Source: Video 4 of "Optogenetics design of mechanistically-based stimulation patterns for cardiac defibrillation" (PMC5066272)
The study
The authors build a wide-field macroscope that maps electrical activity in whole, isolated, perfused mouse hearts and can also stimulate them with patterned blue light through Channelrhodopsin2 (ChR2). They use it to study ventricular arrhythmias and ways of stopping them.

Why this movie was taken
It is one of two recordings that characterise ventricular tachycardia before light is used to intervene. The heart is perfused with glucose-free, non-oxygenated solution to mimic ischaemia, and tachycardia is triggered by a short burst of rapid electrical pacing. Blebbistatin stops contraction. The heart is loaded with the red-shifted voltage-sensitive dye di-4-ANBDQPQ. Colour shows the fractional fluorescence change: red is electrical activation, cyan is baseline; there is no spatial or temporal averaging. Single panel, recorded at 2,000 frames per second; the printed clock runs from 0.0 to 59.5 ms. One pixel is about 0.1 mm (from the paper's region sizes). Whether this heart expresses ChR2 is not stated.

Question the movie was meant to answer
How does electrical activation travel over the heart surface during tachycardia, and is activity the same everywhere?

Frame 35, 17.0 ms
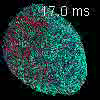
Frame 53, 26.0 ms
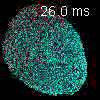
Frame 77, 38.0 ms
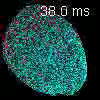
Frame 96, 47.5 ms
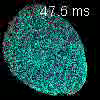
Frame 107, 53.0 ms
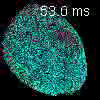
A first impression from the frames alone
A wave stalls for more than 20 ms across a 1-2 mm gap, then activation appears on the far side. Seen: the first wave crosses the top, reaches muscle just past the midline at about 22-23 ms and goes no further. The muscle 1-2 mm beyond stays near baseline, then activates clearly by about 48 ms. A direct crossing would be below 0.1 mm per ms, against about 0.3 mm per ms elsewhere along this slow stretch. Established: depressed sodium current and uncoupling in ischaemia can slow conduction greatly, and delays at narrow isthmuses or sudden tissue expansions are known. Inference: this could be the critical slow link of a re-entrant circuit, or the visible ends of a long hidden route through septum, base or far wall. An independent focus in the second half would look the same. Why it matters: the background asks whether activity is uniform, and this gap would be the natural target for patterned light.

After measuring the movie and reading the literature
Tachycardia wave pauses briefly at the ventricle's top
In one recorded turn of a racing rhythm in one mouse heart, the visible wave stops near the top edge and muscle just beyond fires about 25 milliseconds later, which could be a very slow or hidden link in an electrical loop, or a separate source.

Some tests the mechanism needs could not be run. The clip holds about one cycle of one recording, so fixed beat-to-beat timing is untested, and so are the hidden walls and the effect of light on the strip. Cycle closure, which re-entry needs, came out weak: end and start maps correlate only 0.3-0.4.

What is seen is a delay. The wave activates the left wall at about 9 ms, crosses the top at 17-22 ms and is last detected near the upper right rim at 24 ms. Muscle 1.5 mm further on stays flat, then fires at about 47 ms, and activity continues down the right side at 51-56 ms. An early far-side response above about 10% of the later one would have shown. Of 36 steps round the rim, one exceeds 15 ms (25.5 ms); the next is 3.5 ms. The first reader's two end times are therefore right.

The gap is not silent throughout. The strip between brightens from about 40 ms, above 62 edge-matched patches in six of six windows and in the keyframe taken alone. It probably precedes the far side by about 6 ms, but the intervals include zero at three of four thresholds, and a keyframe falls at 42 ms. Small tiles show two deflections; the larger near-side region does not confirm the second. These are hints, not findings.

Label digits faked activation in the first map and were removed. The far-side delay survives in keyframes alone.

The best explanation, about 60%, is a delayed link in one re-entrant loop. The clockwise order and an estimated 60-66 ms cycle fit the paper's 16.9 Hz. Slow conduction through the strip and a hidden detour are about equally likely. An independent source at the rim, about 20%, is not excluded. The first reader listed these same options; none is proved.

The paper's other tachycardia movie has no such stall: 0 of 35 steps reach 15 ms. The delay is a feature of this recording only.

The paper reports clockwise re-entry and general slowing. Its Figure 2c shows the other movie, and neither Figures 2 and 4 nor Figure S2 marks a local delay. The nearest paper opened, PMC5874259, explains slow links and functional block in infarct border zones. What is left as new is one example in an acutely deprived mouse heart. Averaged isochrones give one time per pixel and could hide such a strip, but that is inference.

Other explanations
1. Independent focus or breakthrough near the upper right rim, about 20%. For: late activity starts locally at the edge; one cycle cannot show a fixed link; cycle closure is weak. Against: timing fits the cycle, and the authors call this movie clockwise re-entry and their VTs monomorphic.
2. Low signal at a curved edge hides the route, about 12%. For: strip is within about 4 pixels of the edge, low amplitude, beside the label. Against: it cannot make the far side late; far stays flat, then rises 68 units at 47 ms.
3. Label, codec or display makes the whole stall, about 3%. Against: label rows removed; keyframes alone give far -76±7 at 42 ms and -20±10 at 48 ms (pixel errors are underestimates). The 40-42 ms start could still be shifted by the codec.
4. Other, about 5%.

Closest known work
Nearest opened: PMC5874259 (passages): source-sink mismatch causing slow conduction, functional block and entrance gaps in re-entrant VT. Same kind of delayed link; it is infarct border zone, here acute glucose/oxygen deprivation in mouse. Left as new: only this one example and its numbers.
PMC5066272 (source, opened): same movie, re-entry and general slowing; not the local delay.
PMC6856379 (passages): simulated acute ischaemia, block, macro and transmural re-entry; human model.
PMC10729946 (passages): single spiral waves about 20 Hz in mouse heart, same dye; no gap in passages read.
PMC6117584 (passages): same group, artificial delayed optical link simulates re-entry.
PMC4533242 and PMC8081459: search openings only, not opened.

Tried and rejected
- First maps: bright plateau at top partly clock digits; dropped.
- Label or codec as the whole cause: rejected for the far-side delay, not for the exact strip start.
- Travelling upstroke in the strip at 25-38 ms: not found; 2 ms means stay at -63 to -80 from 24 to 36 ms.
- 'Second half already active at 25-30 ms': not met, far -87 to -93.
- Cycle closure by map correlation: weak, 0.3-0.4.
- Firm claim that the strip fires before the far side: narrowed, intervals include zero at 3 of 4 thresholds.
- Firm claim of double deflections flanking the strip and spread back to the near side: narrowed to small tiles, not confirmed in the larger near-edge region.
- Pixel standard errors not relied on, because colour is block-compressed.

